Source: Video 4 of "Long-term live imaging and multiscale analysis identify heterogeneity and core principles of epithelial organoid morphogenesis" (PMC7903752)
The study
The authors grow mouse pancreas organoids and human cholangiocarcinoma (liver tumour) organoids in matrix, film them for days by light sheet and bright-field microscopy, and measure and model how cells and whole organoids behave.

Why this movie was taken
It is part of the basic description of organoid behaviour, here the inside (lumen) of one large cholangiocarcinoma organoid, at least 500 µm across, with no drug treatment mentioned. Red is H2B-eGFP (nuclei); green is LifeAct-mCherry (F-actin). It is a single-panel 3D volume rendering in a box with grid lines; smaller organoids lie around the large one. The first frame shows the outside; in the last, part of the rendering is cut away so the interior is visible, so changes of viewpoint or cutting are not organoid movement. Stacks were taken every 30 min; the movie covers 84 to 108 h of a 132 h recording. No clock or scale bar is visible in the two frames seen.

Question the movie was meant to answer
Does the interior of a large organoid change over about a day, and if so how and where?

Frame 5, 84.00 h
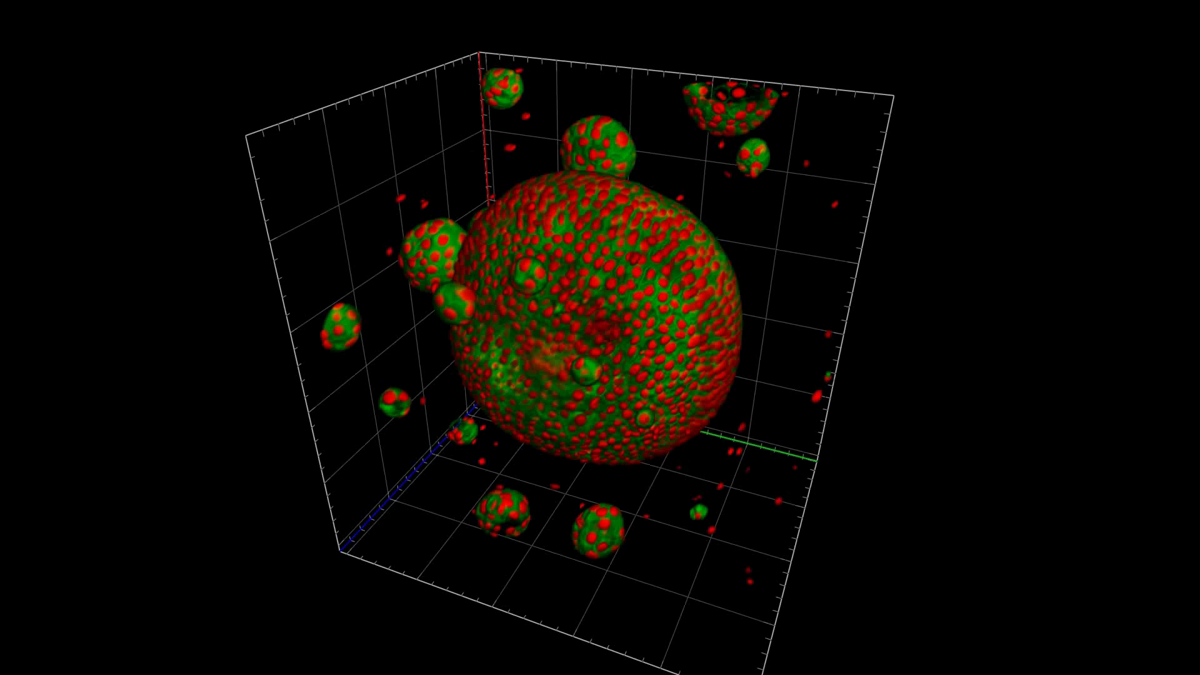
Cholangiocarcinoma cells, tumour cells of the bile-duct lineage, have built closed epithelial shells in the matrix. H2B-eGFP reports their chromatin and LifeAct-mCherry their F-actin, which supports cell cortices and junctions. In comparable cystic organoids, the basal side faces the matrix and the apical side faces the lumen. Ion transport draws water inward, tight junctions retain it, and the resulting pressure stretches the wall while cell division adds area. Dying or extruded cells can collect inside because a sealed lumen has no outlet.

At 84 h the large organoid is well expanded: many hundreds of closely spaced nuclei cover a smooth, rounded and apparently continuous surface, as expected of an inflated epithelium. One side has a shallow, poorly resolved patch, which could be a real dent, perhaps where neighbours press, or weaker signal there. Small organoids with far fewer cells lie against it or nearby, so growth has been very uneven. One neighbour, cut by the volume's edge, shows a nucleated wall around a hollow space. Isolated nuclear signals in the matrix, with little actin, are probably dead cells or fragments.

The large organoid's lumen is still hidden, so whether it is empty, holds shed cells or is crossed by tissue remains open. Following that interior over the next day is the test.

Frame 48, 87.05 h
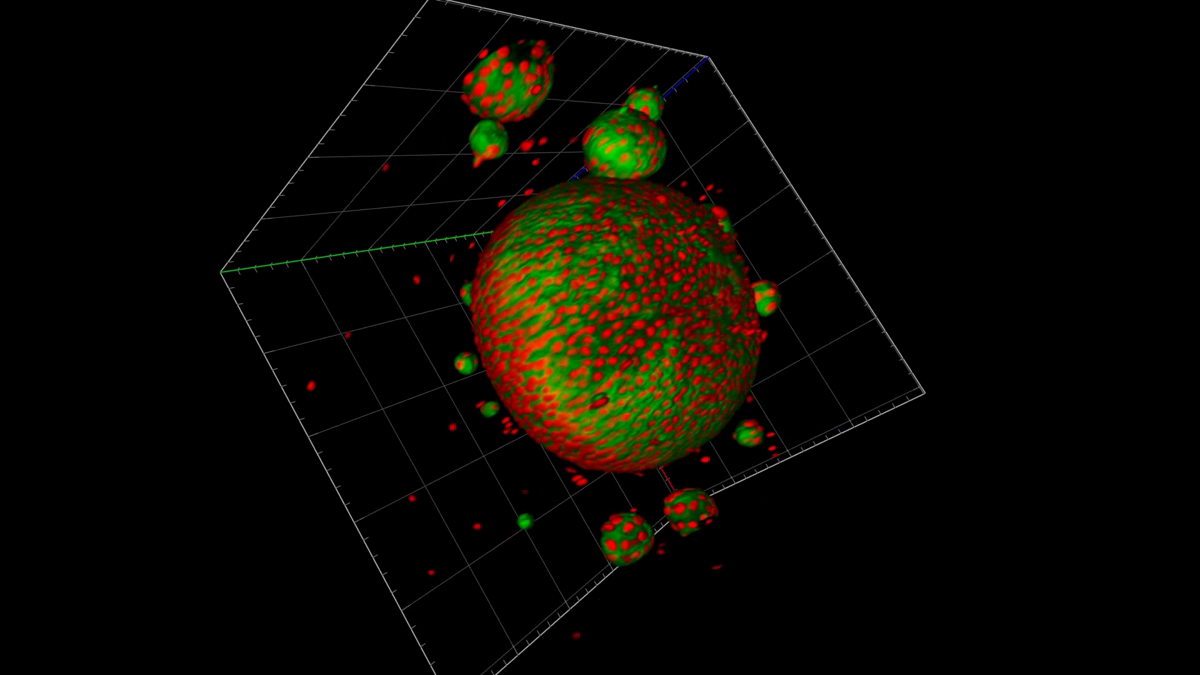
The large organoid is being seen from another side at one moment, not followed over three hours. Its nuclei and its neighbours pass smoothly across the turning view, without the whole-tissue jumps that a new stack every 30 min would bring, so nothing here reports growth, pressure or stability of shape. The turning is likewise not tissue rotation.

What the swing adds is anatomy. The newly exposed wall is as densely nucleated and rounded as the first face, with no obvious rupture, which extends the case for a closed epithelium. The shallow patch on the first face fades as that face turns away; with one stack on show this is a matter of angle and shading, and the wall has not refilled a dent.

Flank nuclei look elongated and all aligned, in small neighbours too. This is probably axial blur of the light sheet stack, so it is not evidence that cells are stretched or oriented. The brighter LifeAct band there likewise need not be an actin cable.

The neighbour touching the large organoid is a distinct body at this moment. The lumen is still hidden.

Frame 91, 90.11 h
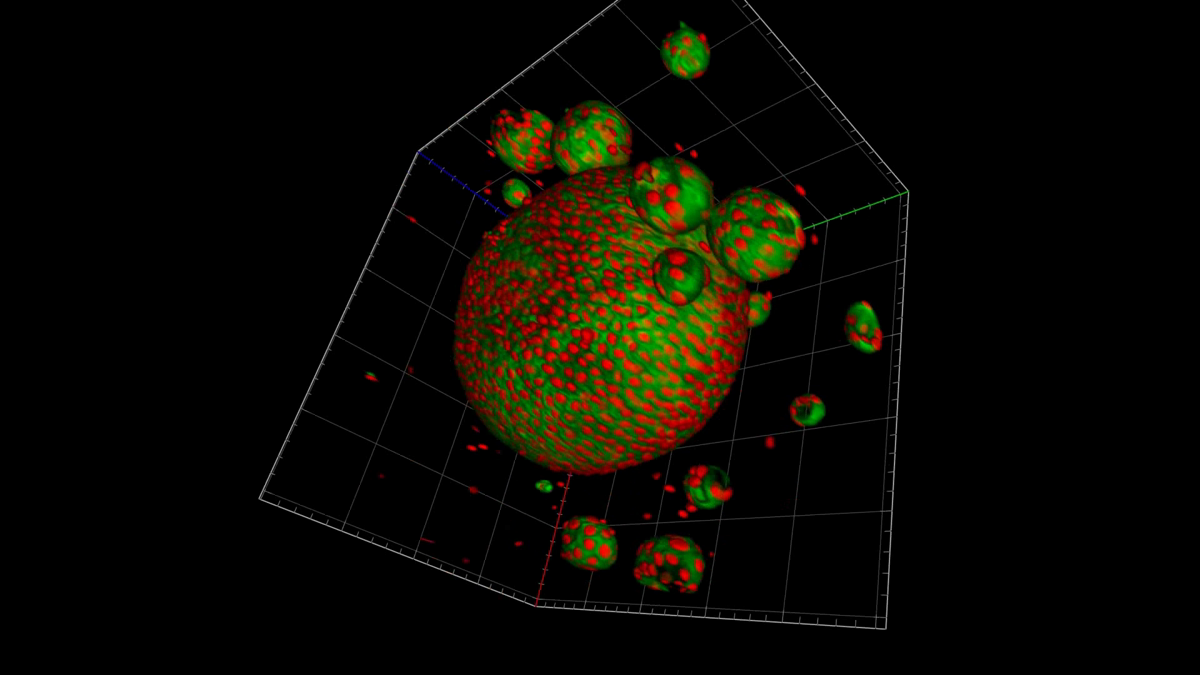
The large organoid's wall is closed on this side too, still at the same moment: the nuclear mosaic turns smoothly with the view and no new stack appears, so this stretch says nothing about fluid retention over time. The face opposite the first one is densely nucleated and shows no clear rupture or collapse. It carries an uneven area, with a swirl of LifeAct beside dim hollows, that stays put on the tissue while the view turns. The epithelium may dip inward there, as it would where tissue inside pulls on or joins the wall, but signal lost with imaging depth could produce much the same appearance.

Nuclei look nearly round when this face is seen head-on and elongated again toward the flank, which strengthens the axial-blur explanation over real cell stretching.

Several small organoids that had been hidden now appear clustered against the large one. Each keeps its own rounded outline, so they are in contact but not fused at this moment. Some smaller bodies look ring-like, suggesting that organoids with few cells can already enclose a lumen, although incomplete signal may exaggerate the openings. The large lumen remains hidden.

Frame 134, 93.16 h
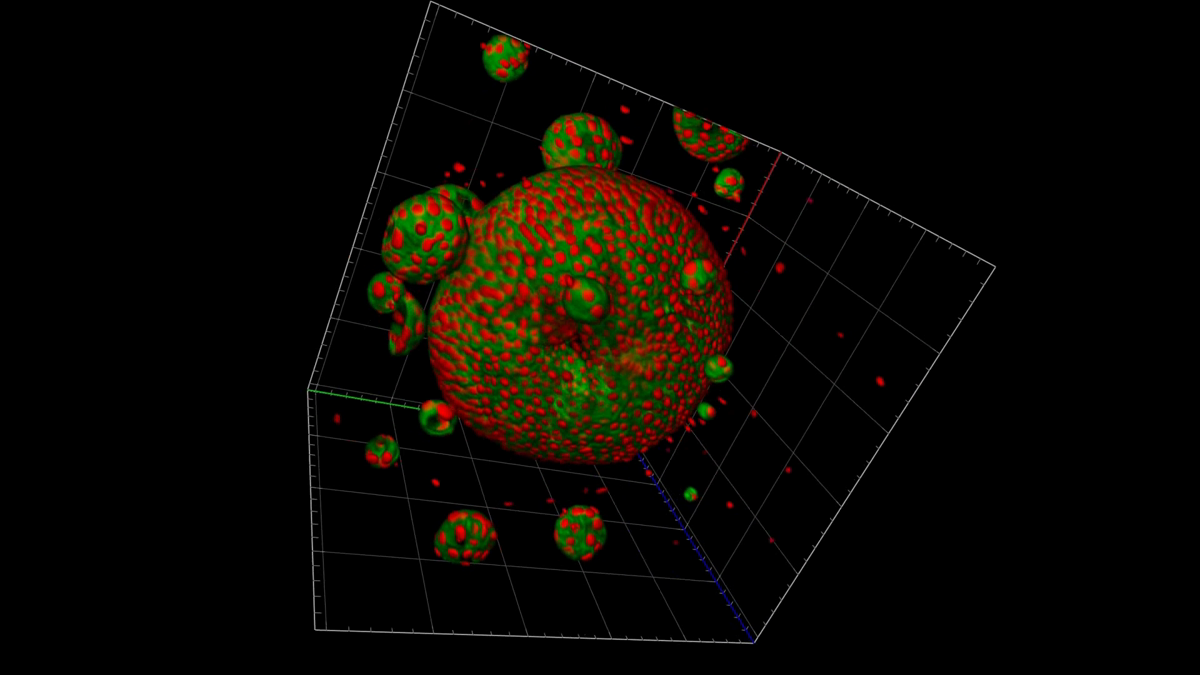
The large organoid's wall is not evenly rounded: the first face comes back into view with a central hollow, patchy LifeAct beside it and dim nuclei deeper in. The same marks were the shallow patch at the start, and because the tissue is still the same stack, the hollow has neither opened nor deepened; the more oblique view simply shows it better.

The wall is probably folded inward here, which luminal pressure would normally resist unless tension, adhesion, outside contact or tissue inside held it. A small organoid sits in front of the hollow, but its alignment shifts with viewpoint, so it stands off the wall and is unlikely to be pressing it in. It could instead shade the wall and exaggerate the gap. An uneven area also lies on the opposite face, so the two sides of the organoid may share a structure running between them, though nothing inside is visible yet.

One small neighbour, seen end-on, is a hollow cup with a LifeAct-rich rim, supporting early lumen formation, though its opening may be lost signal.

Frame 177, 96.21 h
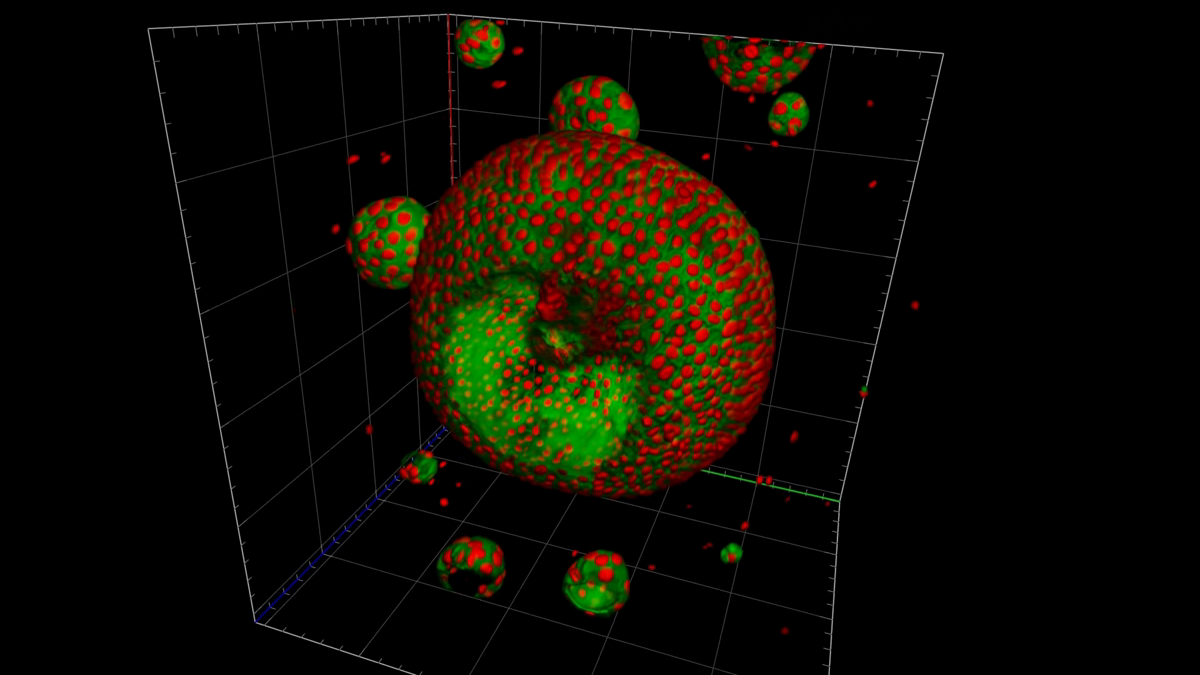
The large organoid's wall is folded inward on this face, and tissue inside is attached at the fold. The view has come full circle, and by about 94.7 h the nuclei match those at 84 h one for one, so all of this is still a single moment. The hollow remains after the small organoid in front has shifted aside and then been cut from view, so that neighbour was neither pressing it in nor hiding it.

The advancing cut, not a rupture, then opens the wall. The lumen appears first as a crescent beside the hollow, as expected if the floor of the hollow is recessed below its surroundings. Through the crescent the inner face of the opposite wall comes into view, broadly covered by LifeAct with nuclei showing only as small dots, which fits an actin-rich apical cortex facing the fluid.

A streaked, LifeAct-bearing body stays at the floor of the hollow and soon stands free as a rounded end. It is probably a stalk of wall tissue running into the lumen, cut across. Beside it lies a clump of crowded H2B signal.

Small neighbours pass from closed spheres to rings to absent as the cut reaches them, confirming hollow interiors.

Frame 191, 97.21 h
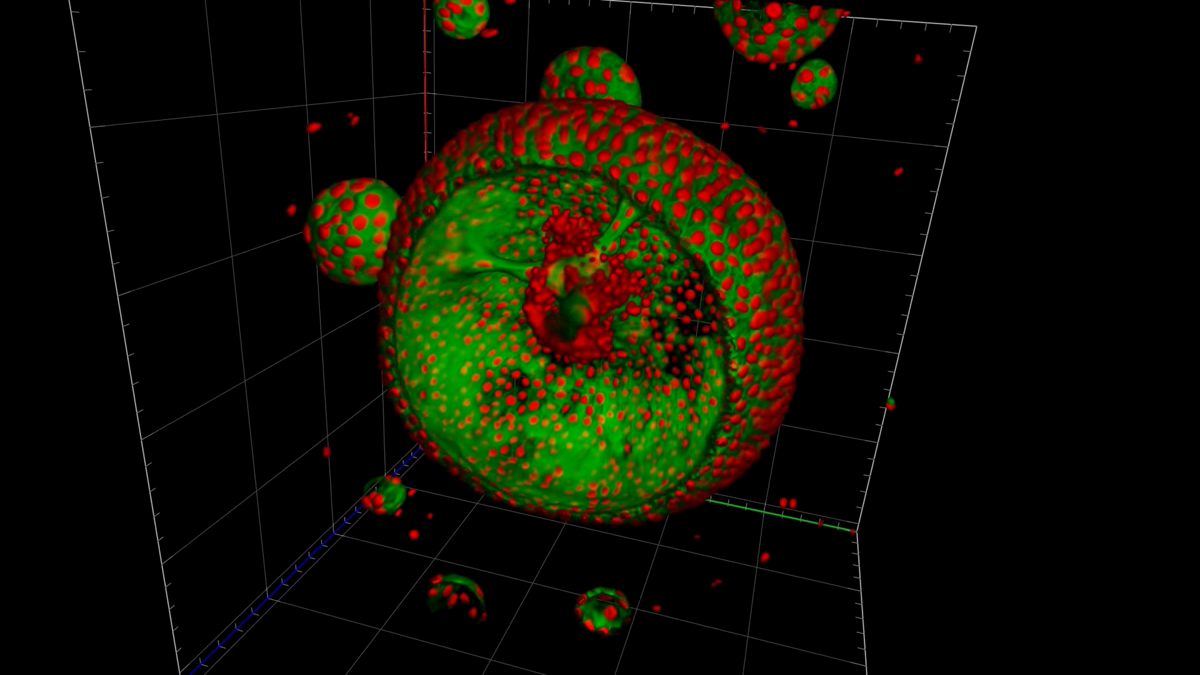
The large organoid turns out to be a fluid-filled shell with tissue inside it, not an empty cyst. The cut now opens much of one side of the same stack: the wall is thin and its inner face is broadly covered by LifeAct, with nuclei showing through as small dots, as expected of an actin-rich apical cortex facing the lumen.

The streaked body at the hollow recedes as the cut deepens and remains as a round, LifeAct-covered end near the centre, so it is a stalk running inward from the folded wall, seen end-on. Around it lies a mass of small, tightly packed nuclei with little LifeAct. LifeAct-rich strands or ridges run from near the mass to the wall, so the complex is anchored, not floating. A stalk with side struts could be tissue left between organoids that fused, or an infolding that has grown across. The loose, crowded nuclei beside it look more like shed or dying cells with condensed chromatin than like ordered epithelium.

The cut, not growth, brings these structures into view. Dark gaps nearby still contain spaced nuclei in places and could be lost signal, so they do not show missing wall.

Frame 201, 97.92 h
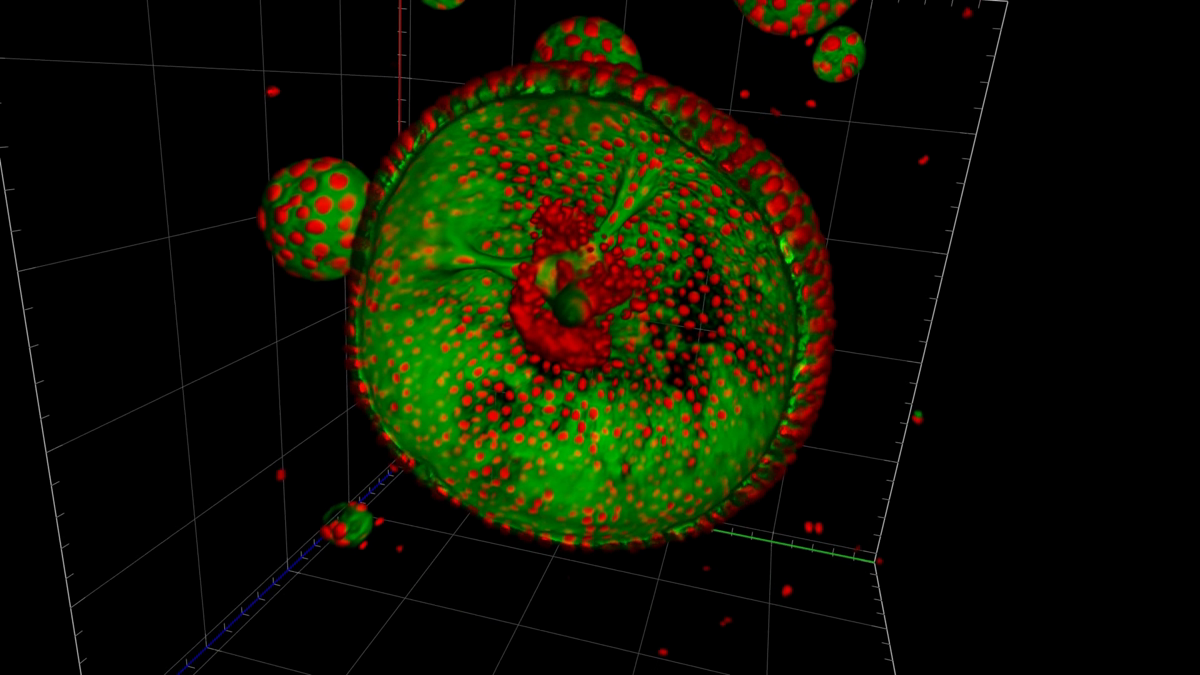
The large organoid's wall is a thin epithelium around one wide lumen. As the cut advances through the same stack, its rim shows roughly one row of nuclei on the matrix side and patches of LifeAct on the lumen side. This supports basal nuclei beneath an actin-rich apical cortex and explains why nuclei show only as small dots from inside.

The ridges broaden into the wall and contain a few nuclei, so they are probably epithelial folds or cellular bridges, not bare actin cables. They run to the central stalk, whose smooth LifeAct surface flares away from the viewer toward the opposite wall. The granular, crowded H2B signal with little LifeAct is packed around the stalk and favours accumulated shed or dying cells caught there, though a compact tissue remnant remains possible.

The exposed rim is rounded, so the inward fold is local to the point where the stalk joins the wall and is not a general buckling.

The mass, stalk and ridges keep their exact arrangement because no new stack has been shown; this says nothing about their stability.

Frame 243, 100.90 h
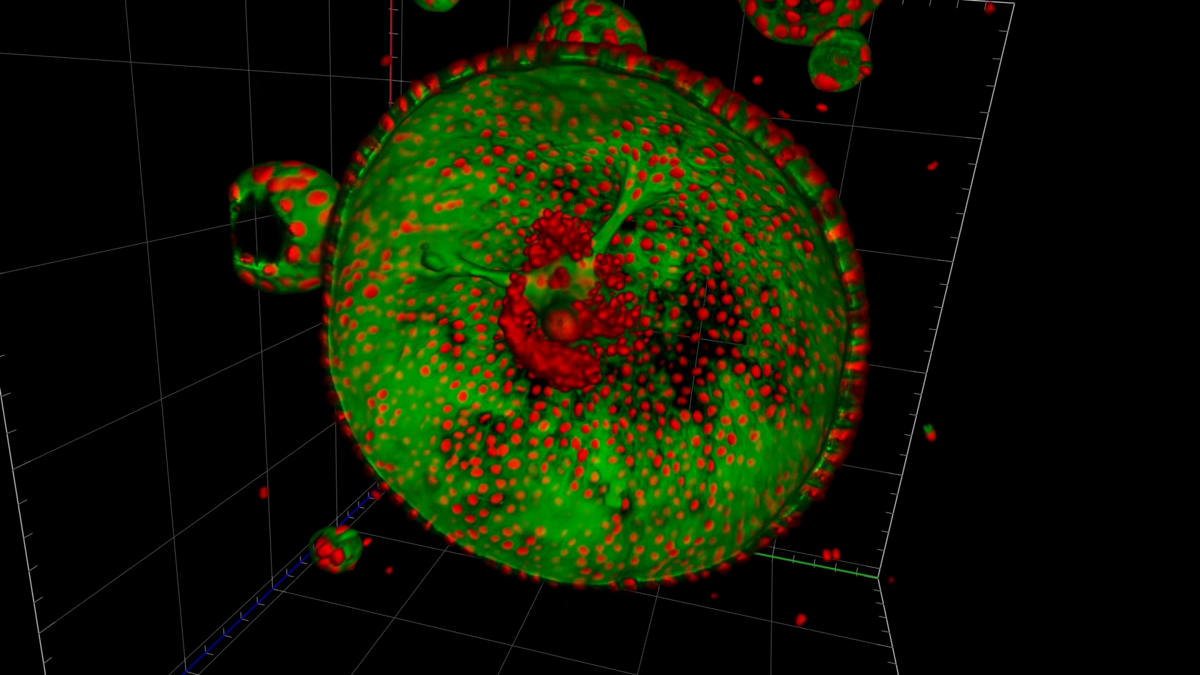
The large organoid swells while its internal bridges are drawn thin. Living time now starts to run: nine new stacks appear, about 4.5 h at 30 min each, with cut and box nearly fixed. The rim widens by about 7%, the box by less than about 2%, so luminal fluid and wall growth are probably enlarging the shell. The neighbour touching the wall opens from a sphere to a ring only when a new stack arrives, so growth or shifting of the tissue carries it through a stationary cut.

The ridge on the side nearest that neighbour starts with a broad base blending into the wall; by 100.4 h it is a slimmer strand ending in a looped foot. The opposite strand also looks more free-standing. This favours cellular bridges being stretched as the walls move apart, with actomyosin contraction a possible helper. They could be leftovers of a partition between fused organoids, but no fusion is seen.

The H2B-rich mass keeps its curved arrangement and nearly its area, and its granules are smaller than wall nuclei, consistent with shed or dying cells. The round end within it gradually shows H2B signal, as expected where the cut crosses a cellular stalk.

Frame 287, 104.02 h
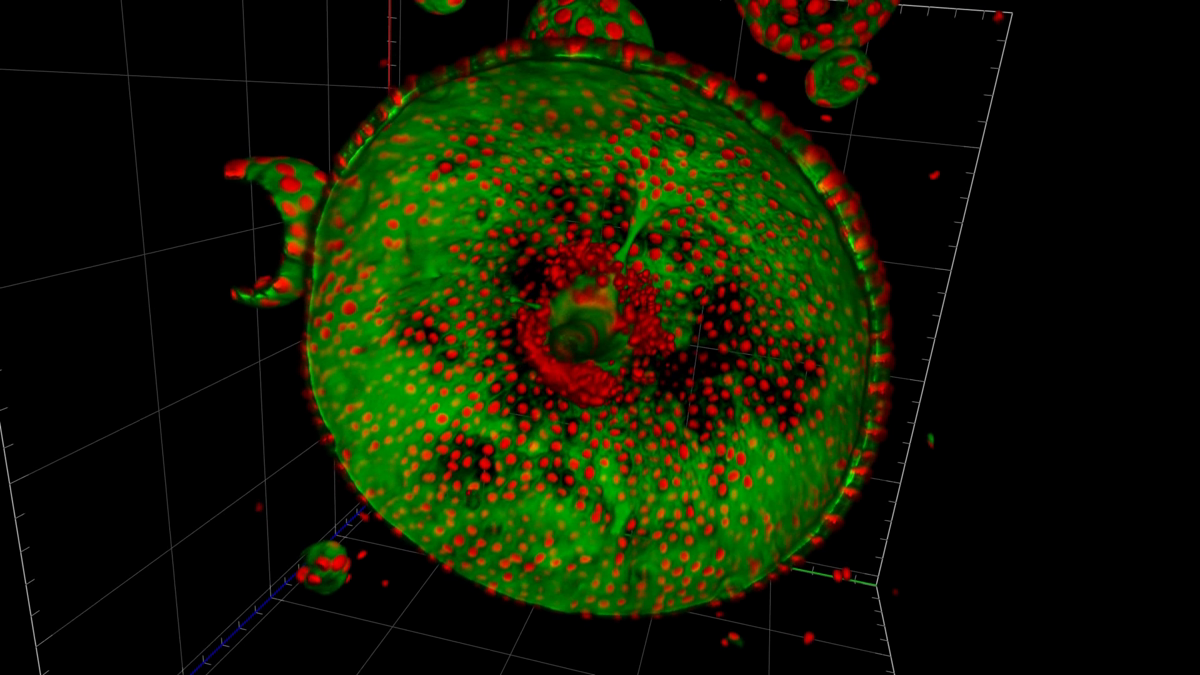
The large organoid loses one of the bridges holding its internal tissue. Over nine more stacks the strand nearest the cut-open neighbour thins, becomes beaded at about 102.5 h and parts in its middle by about 103 h, leaving a LifeAct-rich stub on the central mass. Stub and looped foot still point at each other across the gap before the foot flattens into the wall. With both ends still in view and the cut stationary, breakage fits better than removal by the cut. The opposite strand narrows to a tapered tip.

The rim widens by about a further 8% and nearby bodies mostly shift outward, consistent with continued swelling that stretches bridges to failure, probably helped by actomyosin contraction. The neighbour passes from a ring to a crescent as tissue moves through the fixed cut.

The H2B-rich mass stays near the centre but begins to thin, losing roughly 15% of its dense area. That exposes the LifeAct-covered flank of the stalk, flaring outward around the round cut end, so the apparent pocket is the stalk seen down its length, not a cavity. LifeAct-poor areas spread around it while their nuclei stay evenly spaced.

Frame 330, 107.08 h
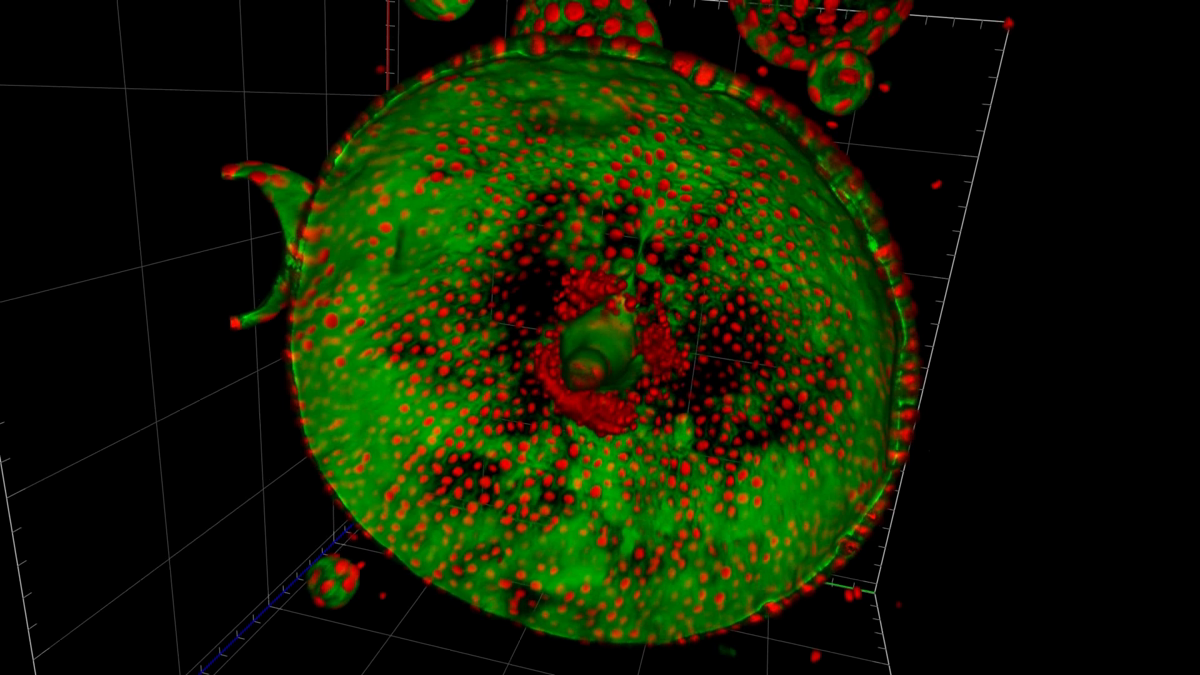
The large organoid keeps swelling: over ten new stacks its rim widens by roughly 7% while the box around it hardly changes and the cut stays put, so neither zoom nor deeper cutting explains it. Organoid growth can still carry a different level of the shell into the cut, so this is not a pure measure of volume. The wall moves toward the crescent-shaped neighbour, whose free tips stay put, so swelling may be squeezing it. Luminal fluid and cell division could both drive this.

The stub of the broken bridge shortens and is gone by about 105.7 h, as expected if its cells retract into the central tissue. The remaining bridge thins to a fine LifeAct thread in its middle, between a broad, nucleated foot on the wall and a small cone on the mass, but stays nearly continuous: it is stretched, not clearly failing.

The H2B-rich mass keeps its place while its dense area shrinks further, so its cells may be scattering, breaking down or being lost from view. The stalk's round cut end persists with H2B signal, as a cellular core would.

Evenly spaced nuclei cross much of the LifeAct-poor patches, arguing against holes there; weak actin or lost signal is likelier.

